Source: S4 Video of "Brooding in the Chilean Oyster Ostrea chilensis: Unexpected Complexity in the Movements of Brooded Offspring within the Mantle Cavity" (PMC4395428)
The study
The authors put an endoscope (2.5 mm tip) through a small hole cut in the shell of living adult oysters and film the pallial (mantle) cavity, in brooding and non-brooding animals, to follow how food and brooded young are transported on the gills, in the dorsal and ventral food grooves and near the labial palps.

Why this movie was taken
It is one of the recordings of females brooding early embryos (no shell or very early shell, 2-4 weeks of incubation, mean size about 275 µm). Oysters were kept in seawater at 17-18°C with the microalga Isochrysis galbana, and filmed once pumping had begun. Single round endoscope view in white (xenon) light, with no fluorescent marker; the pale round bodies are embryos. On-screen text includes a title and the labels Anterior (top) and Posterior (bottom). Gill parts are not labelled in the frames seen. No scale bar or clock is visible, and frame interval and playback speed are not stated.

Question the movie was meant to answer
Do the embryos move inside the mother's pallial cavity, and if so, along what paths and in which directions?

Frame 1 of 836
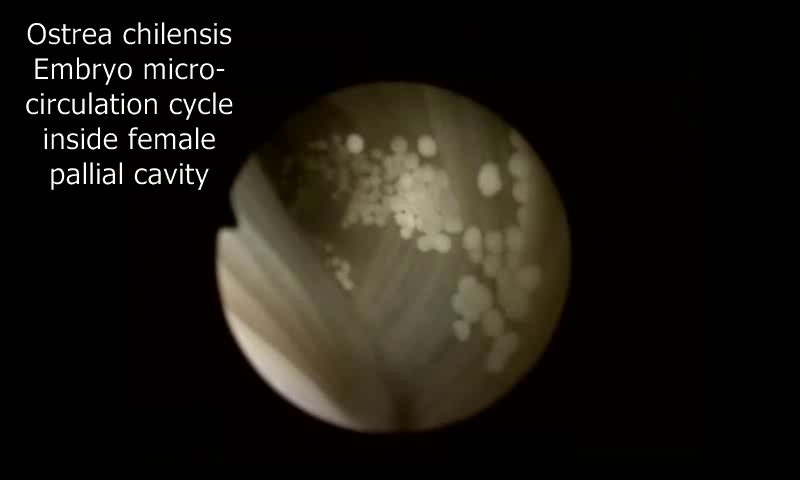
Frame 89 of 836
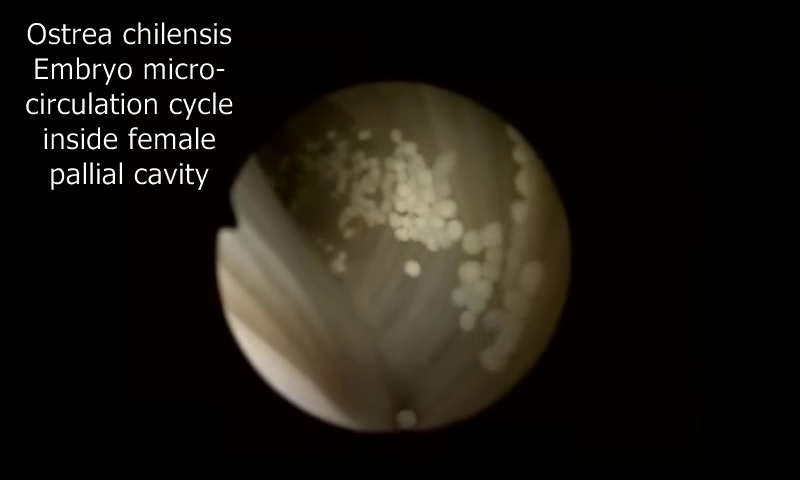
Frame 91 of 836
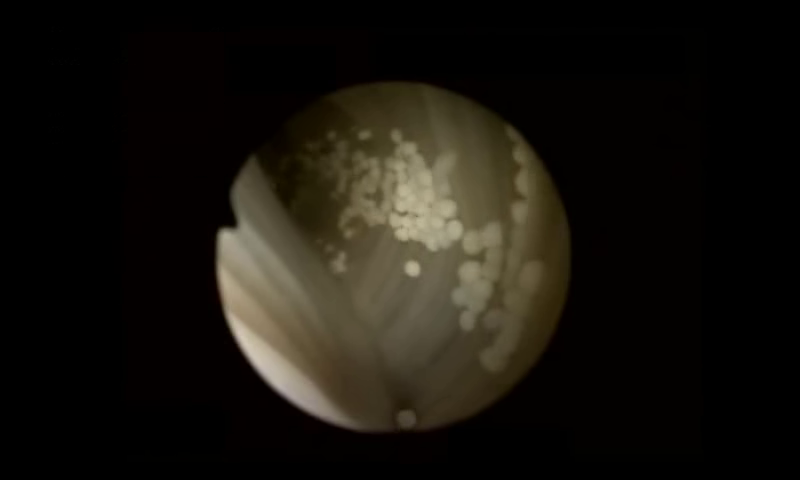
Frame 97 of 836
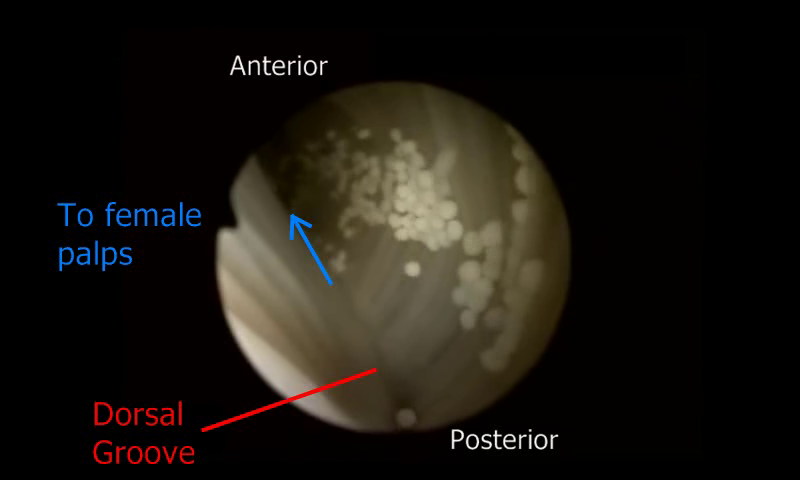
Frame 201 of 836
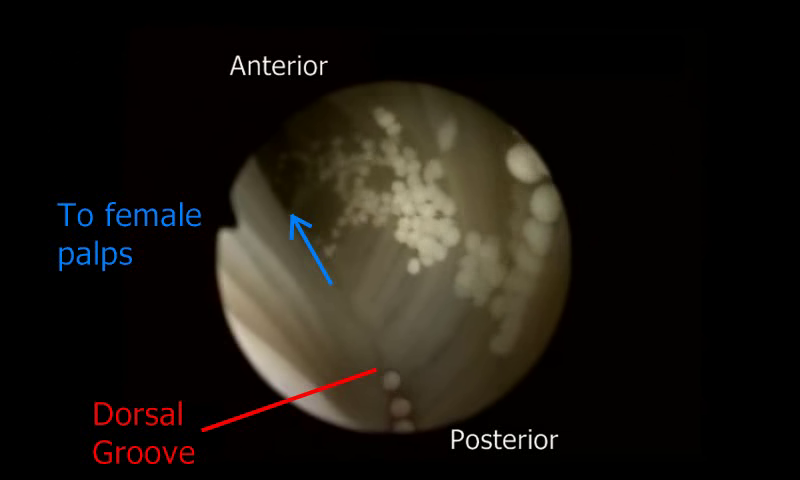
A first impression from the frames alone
A dim row on the margin moves anteriorly from the start, before large embryos come posteriorly over it. Seen: in the close-ups, three or four dim, evenly spaced embryos shift anteriorly in small, steady steps from about 24 to 96, by about one diameter or less, keeping their order. From 119 large, bright embryos enter from the anterior side and move posteriorly, covering the row. The notes describe this margin mainly as a posterior stream. Inference: there may be two layers, with embryos held on the lamella moving anteriorly and near embryos in overlying water moving posteriorly, much like the two flows proposed at the dorsal groove. The steps are small and read from sampled frames, so this is moderate evidence.

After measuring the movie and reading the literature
Embryos ride the gill against passing siblings
In one recording of a brooding oyster, a single-file row of about four embryos along a gill edge creeps toward the mother's front end while three nearer embryos that could be followed moved the opposite way, which fits the paper's own account of embryos carried up the gill and then dropping off it.

Brooding Chilean oysters carry their embryos on the gills. The reader saw a dim, single-file row on a tissue margin creep anteriorly before large embryos came posteriorly over it, and proposed two layers: embryos held on the lamella, and embryos loose in water.

What could not be tested comes first. Contact, depth and ciliary drive need refocusing, stereo views or stopped cilia, and the film has no clock or scale. It shows one animal.

The row and its motion are real. Three of three embryos followed in the kymograph move anteriorly in unchanged order, by 31 to 51 pixels against a spacing of 26-29. All nine time windows are anterior, while the lower gill is still. Two results limit this. The neighbouring right-hand tissue begins to drift late, so the row outruns it in seven of nine windows and not in the last two; independent motion is shown to about frame 85. And a time-shuffle null was too broad to make the mean speed significant, so the case rests on the continuous bands. The 'small steps' are largely repeated video frames.

Three of three near embryos followed move posteriorly. One does so beside the row from frame 1, earlier than the reader thought, and then slips back a little; two come after frame 119. The near stream also pauses and reverses. It covers the row, so it is nearer, but measured size gives little support for a depth difference.

S2 is the same recording: it overlaps the first sixty frames of S4 and shows the row moving anteriorly earlier, in 21 of 21 windows. The whole scene repeats independently in none of five movies. One element does: in S7 a single chain travels in order along the lamella toward the ventral groove. In S11 I could not score the posterior stream.

The best account, at about 70%, is that the row rides the lamella toward the ventral groove while nearer embryos have come loose. It might instead lie in that groove, or be partly carried by the bending margin.

The paper already describes both motions. Its text and Figs 9 and 10 set lamellar transport against falling, Figs 7, 8 and 11 plot the other speeds, and its Discussion describes simultaneous opposite movement. S4 itself labels this area 'Embryos moving to ventral groove'. What is left is one row at one margin, which scores low.

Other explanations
1. The row is in the ventral food groove itself (about 15%): for, single file on an edge, anterior; against, no label and no scalloped groove visible as in S3. Also in the paper.
2. The margin moves or the endoscope drifts (about 12%): against, left tissue 0 px, lower gill within 0.04 px/frame, row faster than right tissue in 7 of 9 windows; for, no difference in the last 2 windows.
3. Substitution of individuals or compression (under 3%): against, continuous bands, NCC >= 0.98 in two embryos.
4. Near embryos are in a maternal countercurrent, not falling: not separable without scale and clock; leaves the row unchanged.

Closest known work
PMC4395428 (opened; the source, and the only paper opened). Same: embryos rising on the lamella and loose embryos moving the other way, with separate speeds. Left as new: only the description of one row and its opposing neighbours at this margin. Six searches returned no other paper on embryo motion in a brooding oyster. Its ref 16 (endoscopy of advanced veligers) is known only through the source text.

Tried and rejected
Block matching on large embryos, frames 117-165, failed (correlation 0.09, one window -1.17); replaced by centroids. Phase correlation on the upright gill jumped by up to 33 px, discarded. Time-shuffle null too broad to test the mean. Threshold following of the first near embryo merges with a neighbour after about frame 61. S11 upper line too saturated. Conversion to um/s not made: no clock or scale. S2 rejected as a replicate. Lower bands of the margin at frames 250-400 drift anteriorly (12 of 12 windows), but individuals are unresolved, so not counted.

